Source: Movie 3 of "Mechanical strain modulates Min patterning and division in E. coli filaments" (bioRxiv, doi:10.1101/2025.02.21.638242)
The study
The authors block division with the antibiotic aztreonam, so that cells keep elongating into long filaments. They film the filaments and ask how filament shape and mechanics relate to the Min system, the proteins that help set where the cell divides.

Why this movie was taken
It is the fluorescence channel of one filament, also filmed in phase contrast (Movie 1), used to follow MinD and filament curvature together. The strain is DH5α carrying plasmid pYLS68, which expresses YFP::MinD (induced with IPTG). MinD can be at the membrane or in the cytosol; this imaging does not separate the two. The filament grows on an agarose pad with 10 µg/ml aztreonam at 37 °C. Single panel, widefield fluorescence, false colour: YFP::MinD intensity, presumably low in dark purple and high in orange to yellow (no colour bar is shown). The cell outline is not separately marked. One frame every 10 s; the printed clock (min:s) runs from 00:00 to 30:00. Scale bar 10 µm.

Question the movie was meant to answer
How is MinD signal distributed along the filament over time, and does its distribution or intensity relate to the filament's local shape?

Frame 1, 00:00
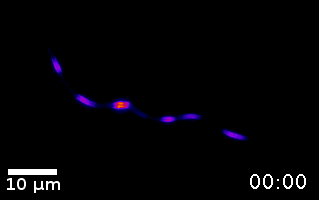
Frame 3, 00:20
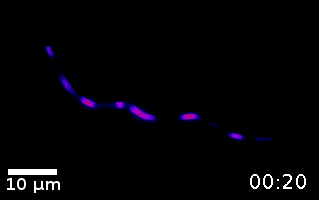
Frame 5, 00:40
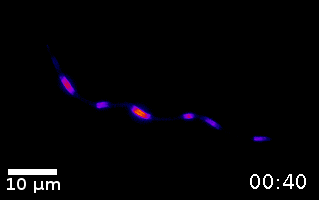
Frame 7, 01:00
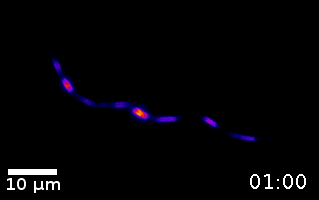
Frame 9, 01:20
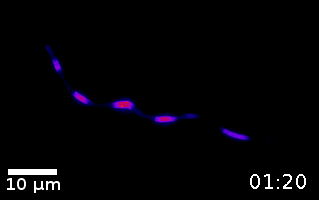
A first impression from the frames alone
The MinD excess at the bend is close to what extra cell volume alone would give. From the notes: phase contrast gives about 1.0–1.1 µm width at the bend and 0.7–0.9 µm in the arms. With mid-values, membrane area per length would be about 1.3 times higher and volume per length about 1.7 times higher. The measured excess is about 1.6–1.7. Inference: the fold could be MinD-rich because a wider cell holds more MinD per length at similar mean concentration, with no curvature sensing. This would also explain an enrichment that is constant while the bend sharpens and recovers after each emptying. The widths are near the diffraction limit, so the match may be fortuitous.

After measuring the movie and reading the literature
Thicker bend accounts for much extra MinD
In the one bacterial filament that could be measured, the bent part is thicker, and its extra room would account for roughly half to two thirds (on a log scale) of its extra MinD division-site protein, leaving about a quarter to a half more than volume predicts.

The tests that would decide this question, a cytosolic volume marker and bent filaments of constant width, cannot be run on these movies. Everything below comes from one filament, and the sharpest available check went partly against the idea: 2 of 2 bend bins hold more MinD than volume predicts.

MinD cycles between membrane and cytosol. A thicker stretch contains more of both per micron and should hold more MinD without any curvature sensing. The first reader proposed that this explains the bright bend, since the excess (1.6-1.7) equalled the estimated volume gain (1.7).

The thickness difference is real. Phase contrast from Movie 1 gives 0.98 um at the bend and 0.78 in the arms, and the transverse spread of fluorescence agrees (r = 0.97). It is present from the first frames, though the filament is already gently bent then.

The numerical match is partly accidental. Midline brightness is 1.72 times higher, but the quantity to compare with volume per length is MinD per length: 2.43 after restoring the clipped display offset. Fitting a blurred membrane tube gives volume 1.60, MinD per length 1.99 and MinD per volume 1.24 (time bootstrap 1.20-1.26; 1.18-1.31 over blur choices). Undeblurred widths leave about 1.5. Volume therefore covers 51-68% of the excess on a log scale. The fits are imperfect, and rejected solid-cylinder fits had lower error.

In eight little-bent arm bins, MinD per length rises as diameter^1.8 (r = 0.90), which supports a volume effect. Yet the left arm varies 1.37-fold at nearly constant diameter, and eight bins cannot exclude area scaling.

The residual is 1.31, 1.16, 1.21, 1.28 in successive blocks as peak curvature goes from 0.34 to 0.93 per um. It does not rise overall, but does over the last three, so a curvature contribution remains possible. Position and optics are also open. The mechanism, cytosolic exchange, is inferred.

The preprint plots this excess (Fig. 2B) and infers slower membrane diffusion in curved regions. Searches of its text found no filament width or volume correction. The principle is known: bulk-to-surface ratio controls Min patterns (PMC8175580), and others divide MinD by cell volume (PMC12263437) or invoke small polar volume (PMC11613459). What is left as new is the local correction in this filament.

No claim is made for the paper's other filaments. Dividing their MinD by local volume, from outlines the authors already have, would be the next step.

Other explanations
1. Curvature-driven accumulation through slower membrane diffusion (the paper). For: residual 1.2-1.5 at the bend; per-volume excess rises over blocks 2-4 with curvature; cohort trend in Fig. 2D. Against: block 1, with least bending, has the largest fitted residual (1.31); the paper's curve is not corrected for width. No curvature correlation in the arms (r 0.17-0.18, p 0.68, n = 8) is a weak test, because arm curvatures span only 0.04-0.15 per um. A plateau would fit. Whole excess 0.1; part of it 0.45.
2. Mid-filament position or gradient. For: the bend is at about 43% of length; the left polar bin is low. Against: right-arm signal per volume is flat (1.08-1.00). Not separable with one filament. Source of the residual 0.25.
3. Optics: blur, out-of-focus light, background subtraction, clipped tails. For: residual changes from about 1.2 to 1.5 with method. Source of the residual 0.3.
4. Whole excess from display clipping. Against: offset correction lowers 2.70 only to 2.43, and the paper's plot shows about 1800 against 1000. 0.03.
5. Reverse or shared cause: more protein or altered wall widens and softens the spot, which then bends. Not testable; 0.1.
These overlap and need not sum to one.

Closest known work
Nearest in principle: PMC8175580 (opened, passages): theory and in vitro, bulk volume to membrane area is a key control of Min patterns. Same principle; differs in studying pattern type in flat chambers.
Nearest in method: PMC12263437 (opened, passages): E. coli MinD concentration taken as fluorescence divided by cell volume, whole cell; filament kymographs use intensity along the axis.
PMC11613459 (opened, passages): suggests lower polar MinD fluorescence may come from the smaller cap volume; same reasoning at another place.
PMC6117030 (opened, passages): simulated Min concentration rises in grooves.
Source preprint 10.1101/2025.02.21.638242 (opened): same filament and excess, curvature explanation.
PMC4601790 (abstract only): Min in flattened cells.
Left as new: a local width correction along one bent filament, and the size of what remains. Eight searches of open titles and abstracts found no such measurement; that is not proof of absence.

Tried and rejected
Peak intensity (1.72) against volume per length (1.57): mixes quantities. Raw width sum without offset: inflates to 2.70. Solid-cylinder fits: lower rms than membrane fits, but bend diameter at the grid limit (1.68 um) and arms 1.37-1.52 um, implausible; residuals 1.23-1.58 are reported, not relied on. Fixed-width forward predictions: replaced by per-bin fits. Regression on width and curvature, 12 bins: width exponent 2.2 (1.1-3.6), curvature coefficient 1.6 (-0.4 to 3.9); curvature unresolved. Frames 89-109 left out of the fits for possible limb overlap; the raw residual there is higher (1.75). Movie 4 as a bent control: saturated.

